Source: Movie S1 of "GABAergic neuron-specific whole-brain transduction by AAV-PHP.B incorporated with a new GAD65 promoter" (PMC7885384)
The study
The authors build and test a 2.5 kb promoter, taken from upstream of exon 1 of the mouse Gad2 (GAD65) gene, for AAV-delivered gene expression in the mouse brain.

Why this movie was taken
It tests whether the promoter can drive a functional protein, the calcium indicator G-CaMP7.09 (brighter when intracellular calcium rises). AAV-PHP.B carrying it was injected into the cortex of adult VGAT-tdTomato mice, whose inhibitory (GABAergic) neurons carry tdTomato. About 3 weeks later, acute coronal slices of motor cortex (200–300 µm) were imaged live at room temperature with a spinning-disk confocal and 40x water objective. This is a recording without drug stimulation. Left panel: G-CaMP over time, in grey. Right panel: one still tdTomato image of the same field, in magenta; it does not change. The methods give one G-CaMP image every 0.1 s; the movie plays 20 times faster than real time. The real time between movie frames is not stated; no clock or scale bar is given.

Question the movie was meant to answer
Does G-CaMP brightness change over time without stimulation, and if so, in which structures and when?

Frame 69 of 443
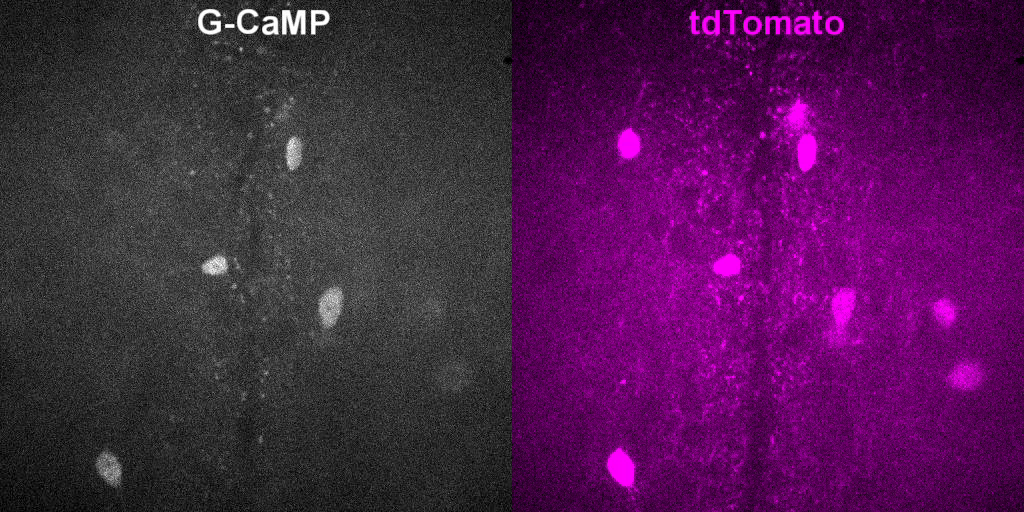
The cells on view are GABAergic interneurons of adult mouse motor cortex, which restrain and time the firing of their neighbours by releasing GABA. Gad2 encodes GAD65, a GABA-synthesizing enzyme found largely at terminals, so its promoter should favour these cells. When an interneuron fires, voltage-gated channels admit calcium, which binds G-CaMP and brightens it; pumps and exchangers then clear the calcium, more slowly at room temperature. Without drugs, the recording, which opens at this frame, asks whether the promoter supplies enough working sensor to report activity the slice generates itself.

Four neurons in focus already show clear G-CaMP in their somata, and each matches a tdTomato-positive cell, as expected for inhibitory-cell expression. Two deeper tdTomato cells give only a faint, blurred signal. Another tdTomato soma, sharply in focus, shows G-CaMP only just above the surrounding tissue, perhaps because it took up little virus or its calcium is low. Small puncta line both sides of a dark strip, probably a blood vessel; they may be cut neurites or axonal boutons, though autofluorescent granules are possible.

Soma brightness combines sensor amount with calcium, so this frame alone cannot separate resting cells from active ones. It provides a reference for later changes in each soma and punctum.

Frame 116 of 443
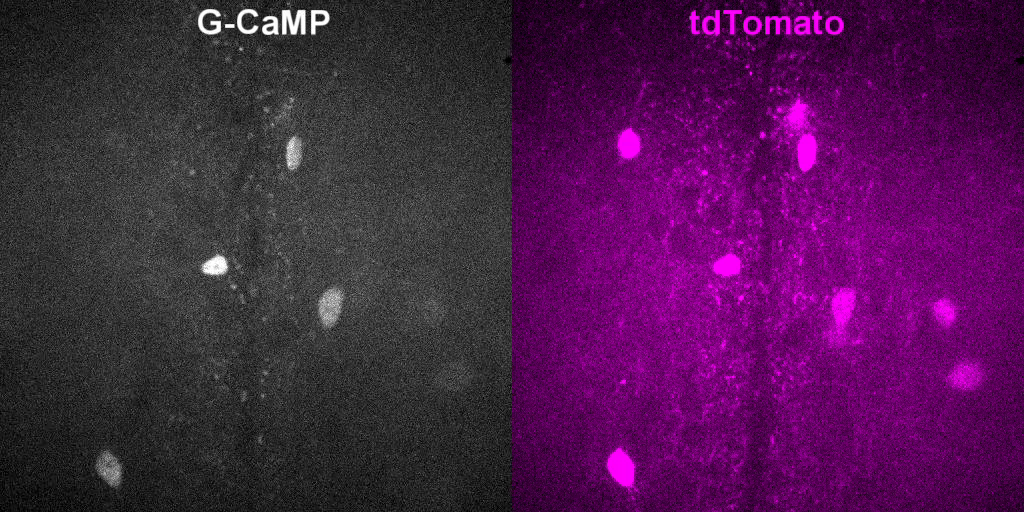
Two interneurons are raising and clearing calcium on their own schedules, so the sensor reports activity without any drug. The small neuron beside the probable vessel is already falling as the recording opens, reaches a low level over about 15 frames, stays there, then brightens between frames 97 and 101 beyond its starting level and remains high. Its earlier brightness was therefore raised calcium, not simply abundant sensor. The sustained high phase probably reflects a train of spikes whose calcium entry outpaces clearance, though release from internal stores could contribute; G-CaMP alone does not show the spikes.

The elongated neuron across the vessel gives four sharp transients, peaking at frames 70, 82, 95 and 109. Each roughly doubles its brightness, mostly within a frame or two, and is gone six to eight frames later. A thin process running away from the vessel, with a bright swelling on it, lights up with each one, which suggests that spikes or bursts invade the neurite as well as the soma. The near-even 12–14 frame spacing hints at intrinsic pacemaking or a rhythmic input. It continues whether the small neuron is low or high, which argues against one shared drive.

The other two sharp somata and most puncta stay nearly steady, so a focus or illumination shift cannot explain the changes. Those somata may be silent, or firing too sparsely to register.

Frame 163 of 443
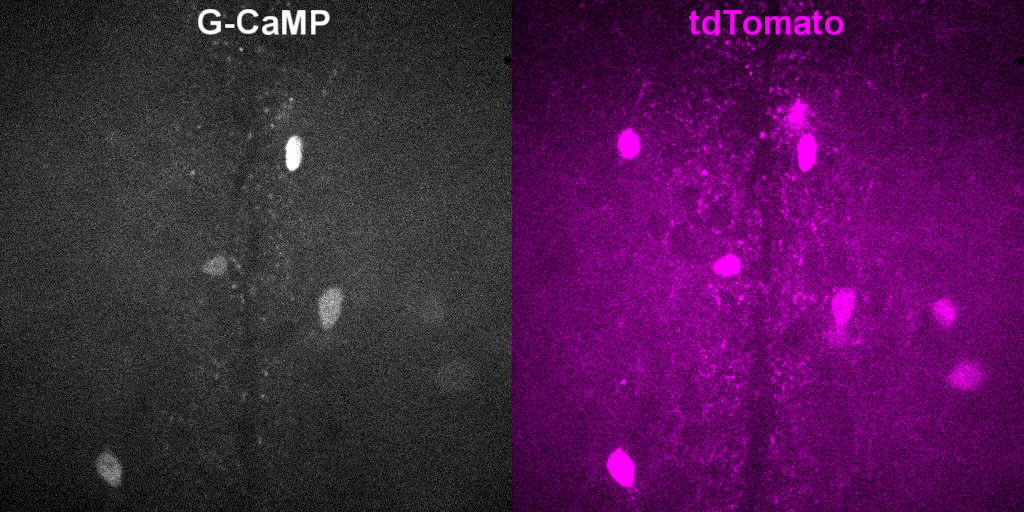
The small interneuron's long calcium episode ends while the elongated interneuron across the vessel keeps its rhythm. The small soma stays bright until about frame 146, is half-way down by 152 and is dim by 163. Its firing has probably stopped or slowed, letting pumps and exchangers clear calcium faster than it enters. This repeats its earlier fall, so the sensor reports both directions reversibly; bleaching would not have allowed the recovery between.

The elongated neuron gives four more transients, at 122, 136, 151 and 163, similar in size to its earlier ones and still 12–15 frames apart. Display saturation may hide differences between peaks. Because the rhythm neither quickens nor strengthens as the small cell's calcium falls, nothing here suggests that the elongated cell was being released from the small cell's inhibition. Its transients halve in about two frames, whereas the small soma takes about 15 to finish falling. The sensor can therefore follow faster decay, so the small cell probably tapers off its firing, carries a larger calcium load or buffers calcium differently.

The larger steady soma shows no event. The steady soma farthest from the vessel fades by about 8% between frames 117 and 148, too small and gradual to call a transient. The puncta and short beaded process beside the small neuron do not share its somatic calcium change, so they probably belong to other cells or are not neuronal.

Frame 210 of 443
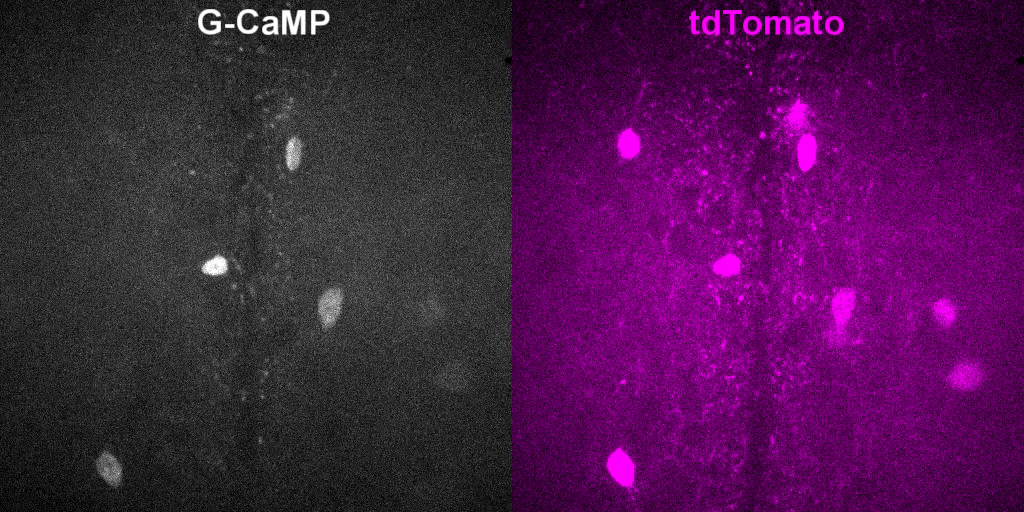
The small interneuron enters another long calcium episode, while the elongated one keeps making brief transients. The small soma finishes its fall by about frame 170, stays at its floor through 186, then climbs within about four frames, from 187 to 190, to roughly four times that level and holds it to 210. It has now switched repeatedly between low and sustained high calcium, probably as it moves between quiet and repetitive firing; intrinsic bursting or changing synaptic input could cause this.

The elongated neuron peaks at 176, 187, 200 and 207. The first three keep to its earlier spacing of about 11–13 frames; the last is smaller and comes only seven frames after the one before, an extra event on top of the rhythm. Such quick falls show that G-CaMP itself need not stay bright for long, so the small cell's plateau probably requires continued calcium entry, although buffering may differ between cells.

Both cells rise at frame 187, but the small cell's earlier rise began two frames after an elongated-cell peak and most transients bring no switch, so coincidence is likely. The elongated cell also fires on time at 176 while the small cell is dim and at 200 while it is bright, so the small cell's state does not appear to gate it. The other two sharp somata show no events.

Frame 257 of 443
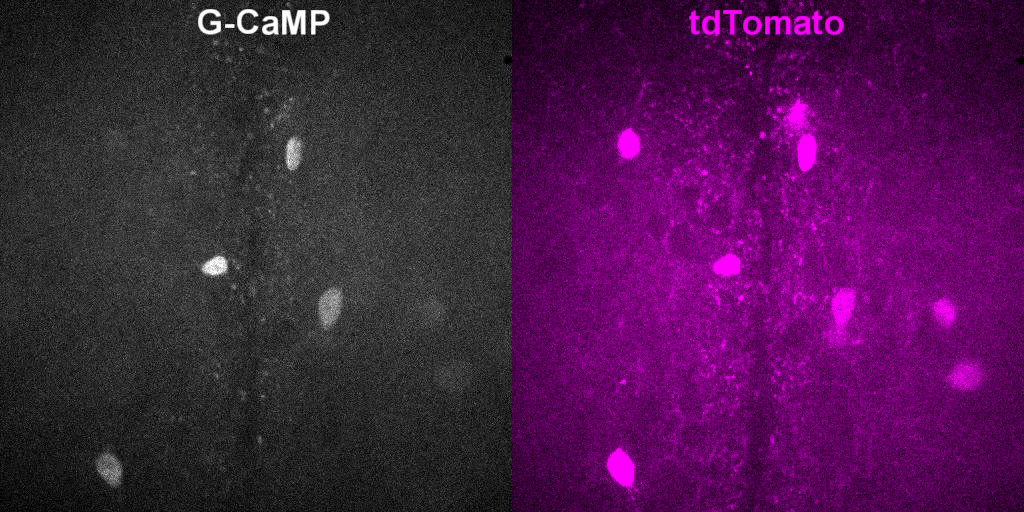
The small interneuron sustains its high-calcium state while the elongated interneuron across the vessel keeps producing brief transients. The small soma stays bright from frame 210 to 257, so this episode, begun at about 188, has already outlasted its previous plateau, which ran from about frame 98 to 152. Its active phases therefore do not have a fixed length. Continued repetitive firing probably keeps calcium entry ahead of clearance. In other work, cortical slice interneurons can fire persistently without ongoing stimulation [PMC3952511], though spikes are not recorded here. Calcium overload in a slice-damaged cell is an alternative, but its earlier returns to a low level argue against irreversible loss of calcium control.

The elongated neuron peaks at 216, 228, 235, 248 and 253. Its spacing, until now mostly 11–15 frames, becomes uneven: the events at 235 and 253 come only seven and five frames after the ones before. The cell has probably gained extra spikes or bursts, from synaptic input or a change in its own excitability. These transients all occur during the small cell's plateau, so the elongated cell does not need release from the small cell's inhibition in order to fire. Separate intrinsic or synaptic drives fit better.

The other two sharp somata show no clear calcium events; like the background, they fade slowly, as bleaching would produce.

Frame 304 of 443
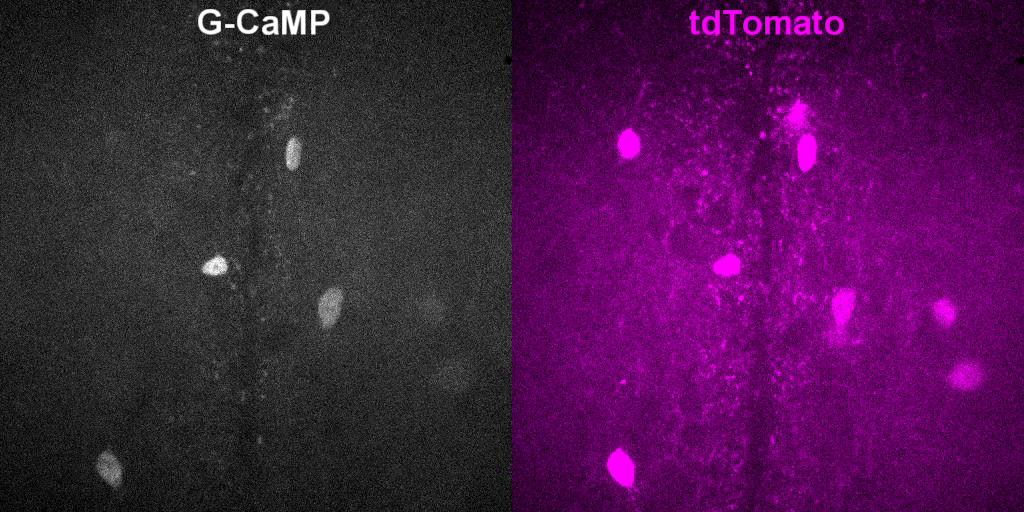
The small interneuron keeps its calcium high throughout, while the elongated interneuron across the vessel adds four more brief transients. The small soma has now stayed bright from about frame 188 to 304, more than twice its earlier plateau, so calcium entry is probably still matching clearance. Its brightness has sagged by about a tenth since the plateau began; bleaching probably contributes, because the steady somata fade too, but slowing spike rate is possible. A small dark spot, roughly a quarter of the soma's width, sits near the cell's centre in both its low and high states, and another steady soma has one as well. It may be the nucleolus or part of the nucleus. In other work, G-CaMP filling the nucleus accompanies injury in slice neurons [PMC11232372], but this spot is too small and too shallow to show that the whole nucleus excludes sensor, so it cannot judge the cell's health.

The elongated neuron peaks at 264, 276, 286 and 298. All are clear, so it makes strong transients while the small cell is high. The 10–12 frame spacing is close to even again after the irregular stretch, favouring an intrinsic pacemaker or repeated synaptic input that is sometimes interrupted by extra events. The other two sharp somata show no clear calcium events.

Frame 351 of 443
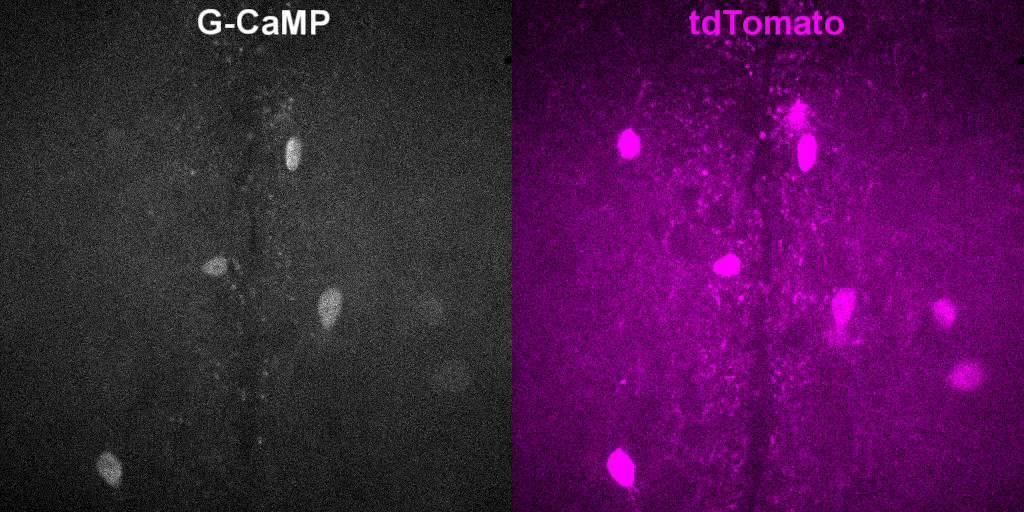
The small interneuron ends its longest calcium episode, while the elongated interneuron across the vessel gives four strong transients. The small soma stays bright through about frame 337, is half-way down by 344 and low, though still falling, at 351. Its plateau lasted about 155 frames, roughly three times the earlier one, yet still reversed, which argues against permanent calcium overload. Firing probably slowed or stopped, letting extrusion and buffering bring calcium down over more than ten frames, as in its earlier fall.

The elongated neuron peaks at 310, 320, 331 and 343, keeping its 10–12 frame spacing. The last peak falls in the middle of the small cell's decline, as the one at 151 did in the earlier decline. Inhibition between the two could produce such a pairing. However, a cell that fires every dozen frames must have a peak close to any moment chosen, and the peaks at 310, 320 and 331 neither required the small cell to fall nor promptly ended its plateau. Coincidence is the simpler reading.

The other two sharp somata show no events and only their slow fading.

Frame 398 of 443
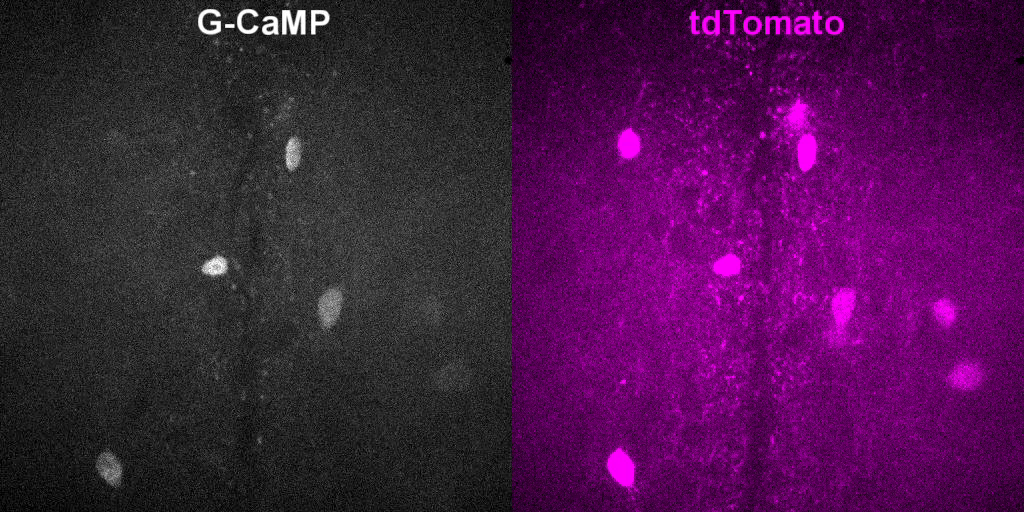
The small interneuron drops to its lowest calcium of this quiet phase, then switches back into its high state. Its soma keeps dimming from frame 351 to about 356, so clearance was still under way when the last note called it low. It starts up at 361, is bright by 366 and holds to 398. The rise takes about five frames, whereas the fall took about 15, as expected if renewed firing admits calcium quickly and pumps remove it slowly at room temperature, perhaps with spikes tapering off. This quiet phase lasted about 18 frames at half height, half as long as the one before frame 188, so pauses, like plateaus, vary in length.

The elongated interneuron gives four transients, at 355, 368, 382 and 393. They stay 11–14 frames apart across the small cell's low phase, its switch and its new plateau. The rhythm ignoring all three conditions is good evidence that the two cells follow separate drives, and shows no sign that one inhibits the other. Intrinsic pacemaking or a rhythmic input private to the elongated cell would fit.

The other two sharp somata show no events.

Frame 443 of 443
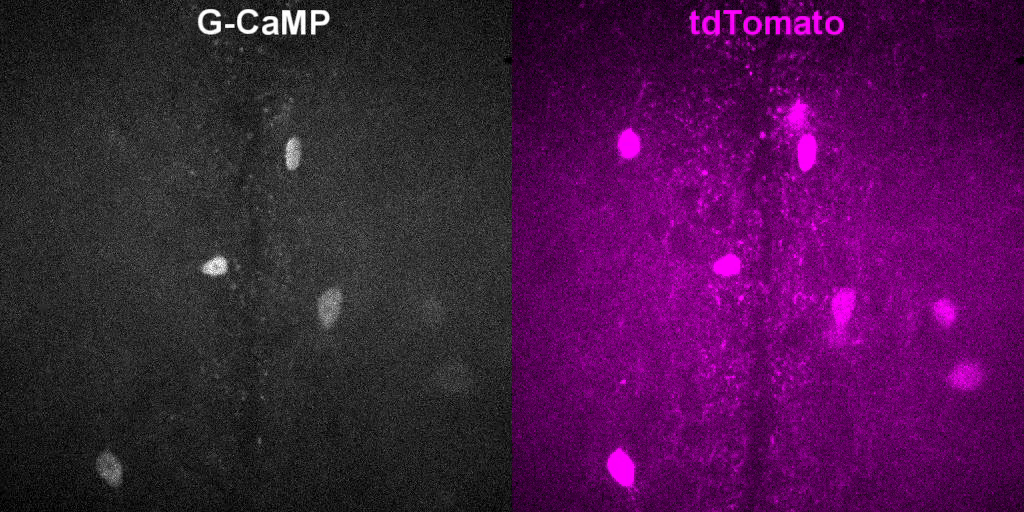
The small interneuron holds its calcium high to the end of the recording, while the elongated interneuron across the vessel keeps up its brief transients. The small soma stays bright from frame 398 to 443, so this plateau has lasted at least 80 frames and is cut off by the end of the movie. The elongated neuron peaks at 399, 412, 424 and 437, with a smaller event at 441. Most follow its usual 12–13 frame spacing; those at 399 and 441 come only six and four frames after the ones before, again extra events on top of the rhythm. The small cell's plateau continues through all of them, so the two probably follow separate drives.

Without stimulation, then, G-CaMP reports reversible calcium changes in two of four sharp somata: long plateaus in one and repeated, roughly rhythmic transients in the other. Different firing patterns probably explain this, but blocking spikes or synaptic input would be needed to test that. The other two somata show no events. Since the recording opened they have faded by roughly a fifth to a quarter, much as the background has, so bleaching is the likely cause; their signal shows sensor expression without detectable activity, and does not prove silence.

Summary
Cortical interneurons restrain their neighbours with GABA. When they fire, calcium enters the soma and brightens G-CaMP, then pumps and exchangers remove it. Here the Gad2 promoter supplies enough sensor to follow this cycle in an unstimulated slice, and every sharply focused G-CaMP soma matches a tdTomato-positive neuron.

The small interneuron beside the probable vessel alternates between low and sustained high calcium. It is falling when the recording opens at frame 69, is high from about 98 to 152, low until 187, high again from 188 to 344, at a minimum near 357, and high from 362 to the end. The elongated interneuron across the vessel instead makes about 34 brief transients, roughly one every 10–15 frames throughout, with occasional extra events at shorter intervals from frame 207 on. A process running from its soma, with a swelling on it, brightens with these transients, so the signal reaches its neurites. Sustained firing and repeated spikes or short bursts probably explain the two patterns, although spikes were not recorded. The other two sharp somata and most puncta show no clear events. Frame numbers cannot be converted to seconds because the real interval is not stated.

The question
Yes: G-CaMP brightness changes without stimulation, clearly in two of the four sharp interneuron somata and in a process of one of them. The small soma is bright at 69, dim at 163, bright at 257, dim at 351 and bright at 443. The elongated soma roughly doubles in brightness at each transient, as at 163, and is back at baseline within about six to eight frames. The remaining somata fade slowly by a fifth to a quarter, like the background, which fits bleaching; their lack of events argues against focus or illumination changes as the cause of the others.

The movie answers where and in what order clearly, but when only in frames. It shows a working sensor in these cells, but does not prove that spikes cause the changes, and one field cannot establish how common they are.

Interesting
The two active interneurons have distinct calcium patterns, plateaus against rhythmic transients. They could be different subtypes, or similar cells with different inputs or buffering. In other work, neurogliaform and fast-spiking interneurons can be driven into persistent firing in slices [PMC3952511], and somatostatin cells show persistent firing more often than other types [PMC5040712], so the pattern alone does not identify the cell. I am confident of the difference but not its cause. Cell-attached recording during imaging, tetrodotoxin, synaptic blockers and later subtype staining would separate these.

The elongated neuron keeps time: its first eleven transients are 11–15 frames apart, and the spacing holds across the small cell's highs, lows and switches. Later the rhythm loosens, with some intervals of four to nine frames. An intrinsic pacemaker with added synaptic events could do this, as could rhythmic input. I am confident of the rhythm, less so of its source; blocking glutamate and GABA receptors would tell them apart.

The small neuron rises in about five frames but takes about 15 to fall, every time. The elongated cell's transients halve in about two frames, so the sensor itself is not that slow. Tapering firing, a larger calcium load or stronger buffering could explain it. My confidence in the asymmetry is high; recording spikes and repeating at physiological temperature would test the cause.

